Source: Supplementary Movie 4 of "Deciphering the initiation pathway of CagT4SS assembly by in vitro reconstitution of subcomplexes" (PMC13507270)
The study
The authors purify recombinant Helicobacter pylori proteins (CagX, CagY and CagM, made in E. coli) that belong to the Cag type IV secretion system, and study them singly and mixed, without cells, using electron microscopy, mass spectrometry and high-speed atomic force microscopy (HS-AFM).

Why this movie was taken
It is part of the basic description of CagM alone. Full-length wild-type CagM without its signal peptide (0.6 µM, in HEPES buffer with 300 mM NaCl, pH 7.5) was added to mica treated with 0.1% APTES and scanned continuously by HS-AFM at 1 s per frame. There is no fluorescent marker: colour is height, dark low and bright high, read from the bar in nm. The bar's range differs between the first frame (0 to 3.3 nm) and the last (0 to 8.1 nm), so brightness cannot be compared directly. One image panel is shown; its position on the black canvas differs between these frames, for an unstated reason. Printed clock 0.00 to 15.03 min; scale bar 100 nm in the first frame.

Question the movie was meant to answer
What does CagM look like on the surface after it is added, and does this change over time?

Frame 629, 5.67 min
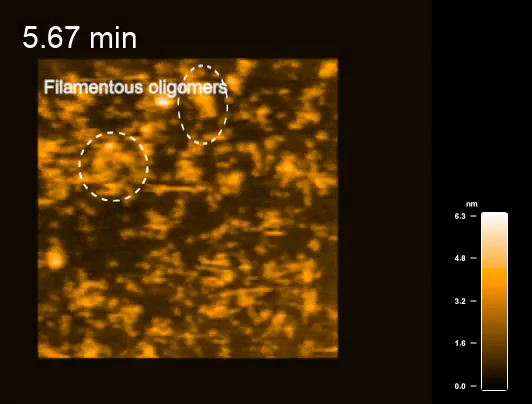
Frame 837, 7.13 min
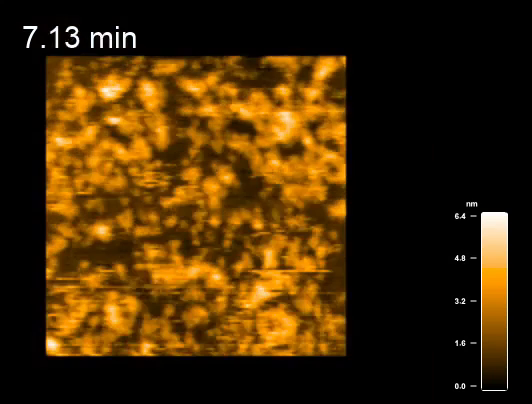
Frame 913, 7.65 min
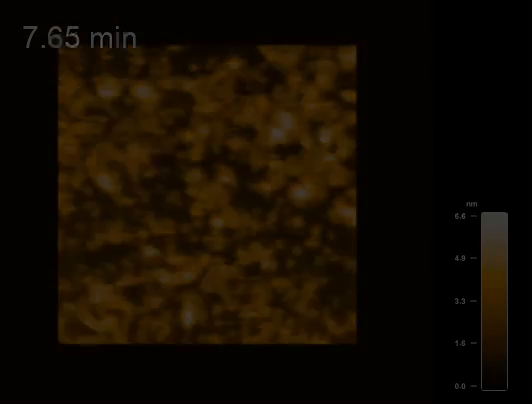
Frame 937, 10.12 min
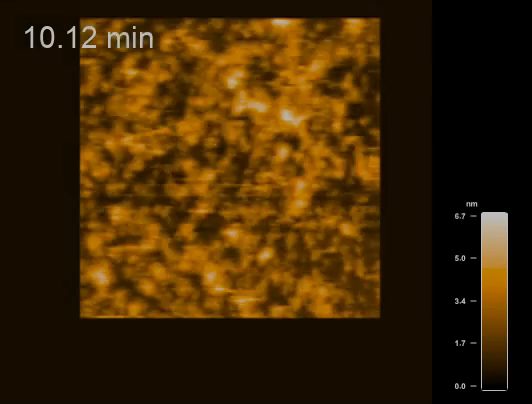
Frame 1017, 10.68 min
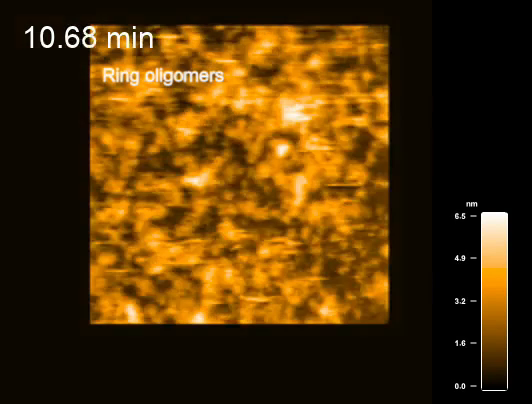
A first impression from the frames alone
The longest-lived closed loop is in the 'filamentous' phase, and its site may survive the 7.68-10.03 min cut. Seen: a tall cluster absent at 5.67 min is present at 5.88 min. By 6.22 min CagM surrounds a low centre beneath it, the gap is narrower and partly occupied at 6.53-6.87 min, and the cluster with its hollow is still recognisable at 7.13, 7.52 and 7.65 min, about 85 s in all. At 10.12 min, after the cut, a high cluster with a hollow just below it lies at nearly the same drift-corrected place with similar spacing, and the tall particle of the previous finding sits on the hollow's lower rim. The panel's position also shifts gently across the cut, consistent with drift correction continuing. The summary says no lasting raised ring was seen; this loop is the main challenge to that. Inference: a large oligomer may land, recruit CagM around itself and remain a site for later rings, linking the authors' filament and ring stages physically.

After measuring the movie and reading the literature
A CagM loop outlasts the movie's cut
In one film of the bacterial protein CagM settling on mica, an uneven loop about 40 nm across formed beside a suddenly arrived tall clump and lasted about 105 seconds up to a cut, after which the clump and a partly filled gap lay in the same place, but much of the surrounding layer had also survived and tall clumps in general did not clearly gather protein around them.

Two tests decide how far this can go. The scans inside the 7.68-10.03 min cut are unpublished, so continuous presence cannot be checked. The test of whether tall CagM clusters generally gather protein was run and does not support it. What follows concerns one loop in one movie.

The observation is real. Scans stay registered on the canvas while the panel moves. At 5.87 min the cluster's volume rises from 1483 to 2185 nm3 between kept frames, just after a smeared mass appears beside it. Low protein already stood at the spot. With the authors' ellipse masked, the hollow below is enclosed by more than 0.7 nm in 0 of 18 frames before and 77 of 85 frames afterwards, up to 7.65 min, including the last 33 of 33. That is about 105 s, with intermittent closure early on. The rim ranges from 1.3 to 4.3 nm, unlike a regular ring.

Across the cut the field matches at a shift of -9,-3 px, correlation 0.62 against 0.36 for the next peak. The cluster then falls on its old place. The hollow is still enclosed in 15 of 15 frames, but shallower and partly covered by a tall particle.

Persistence is not special to it. Local correlation is 0.51 here and 0.60 at the median window, and 5 of 13 pits, this one included, were present in more than half of the frames after the cut. Closure is cheap: phase-randomised surfaces held more closed pits at 15 of 15 times.

Recruitment is weak. For it: the masked annulus gained 0.44 nm, against 0.06 +/- 0.18 nm elsewhere, and the pit was the deepest of 17 before the cut. Against it: the lower rim stood there first, and tall peaks beat the grid median at only 3 of 7 and 4 of 6 places in two windows. A third window gave 9 of 10, but four of those peaks are this cluster and its own rim.

The paper describes continuous dissociation and re-association, then rings; the passages read give no lifetime. Fig. 1f could not be opened; Suppl. Figs 2 and 4 do not show this experiment. Later 'ring' circles overlap this cluster, a caution for reading the labels as separate stages. Septin layers on mica also become stable once the surface is covered, so a layer that settles with crowding is ordinary. The missing scans, or a second CagM-alone movie scored blind, would be needed for any seed claim.

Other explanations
1. The cluster is a seed that recruits CagM (about 12%). For: left and right rims rose after arrival (1.44 to 2.63 and 1.02 to 2.02 nm); annulus gain as above. Against: in the test over all tall peaks, later gain by 814-832 exceeded the grid median at 3 of 7 peaks (frames 625-652, p = 0.44), 4 of 6 (655-700, p = 0.11) and 9 of 10 (703-745, p = 0.006). The last is not independent: 4 of its 10 peaks are this cluster and its own rim. Of the two newly appeared peaks in the 655-700 set, one was at the 64th and one at the 11th percentile. The studied cluster itself was at the 96th percentile from 655-700, 71st from 703-745.

2. A true CagM ring (about 4%). For: closed and lasting. Against: rim height varies more than threefold, it is wider than the 33 nm ring in the paper, and no subunits are resolved.

3. Chance closure. Part of the best explanation. For: phase-randomised surfaces contained more closed pits than the data at 15 of 15 times tested. Against chance alone: random points were enclosed in 0.31 of frames at 868-907, this site in 1.00.

4. Artefact (about 4%). Drawn circles masked, loop remains; image sharpness unchanged at 6.9 min in an overlay-free box; display scaling removed. Not excluded: tip broadening, and tip-driven rearrangement.

5. A different cluster took the place during the cut (about 5%). Not directly testable; the whole-field match argues against it.

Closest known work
- PMC13507270 (opened in passages; source, nearest). Same movie, same loop circled as a filament. Left as new: its duration, step arrival, registration across the cut, and the overlap of filament and ring labels at one place.
- PMC7545167 (opened in passages). HS-AFM of septins on mica: diffusion-driven assembly, filaments templating others, and filaments stable without fragmentation after the surface was fully covered. Same: a layer that becomes stable with coverage, and templating. Differs: protein, ordered filaments, no enclosed loop or site tracking.
- PMC7496922 (opened in passages). HS-AFM imaging can break even streptavidin-biotin binding; a caution for the arrivals and losses here.
- PMC7511236 (opened in passages). CagM inside the native complex, not alone on a surface.
- PMC11024343, PMC6043855, PMC4841516 (search abstracts only). Loss of CagM disorders the outer cap; membrane-pore proteins studied by AFM, with arcs for listeriolysin.
Six searches found no report of this loop.

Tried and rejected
- Zero canvas shift across the cut: rejected; the field needs -9,-3 px.
- Tip or sharpness change at 6.9 min: an apparent drop vanished in an overlay-free box.
- An excess of closed loops in the field: rejected; phase-randomised surfaces have more at 15 of 15 times.
- Unmasked annulus gain of 0.52 nm: contaminated by the drawn ellipse, replaced by 0.44 nm masked.
- A uniquely persistent site: rejected; other pits also span the cut, and local correlation here is below the field median.
- Tall clusters as seeds in general: not supported.
- Following the site to 15 min: by eye only, so no claim is made.

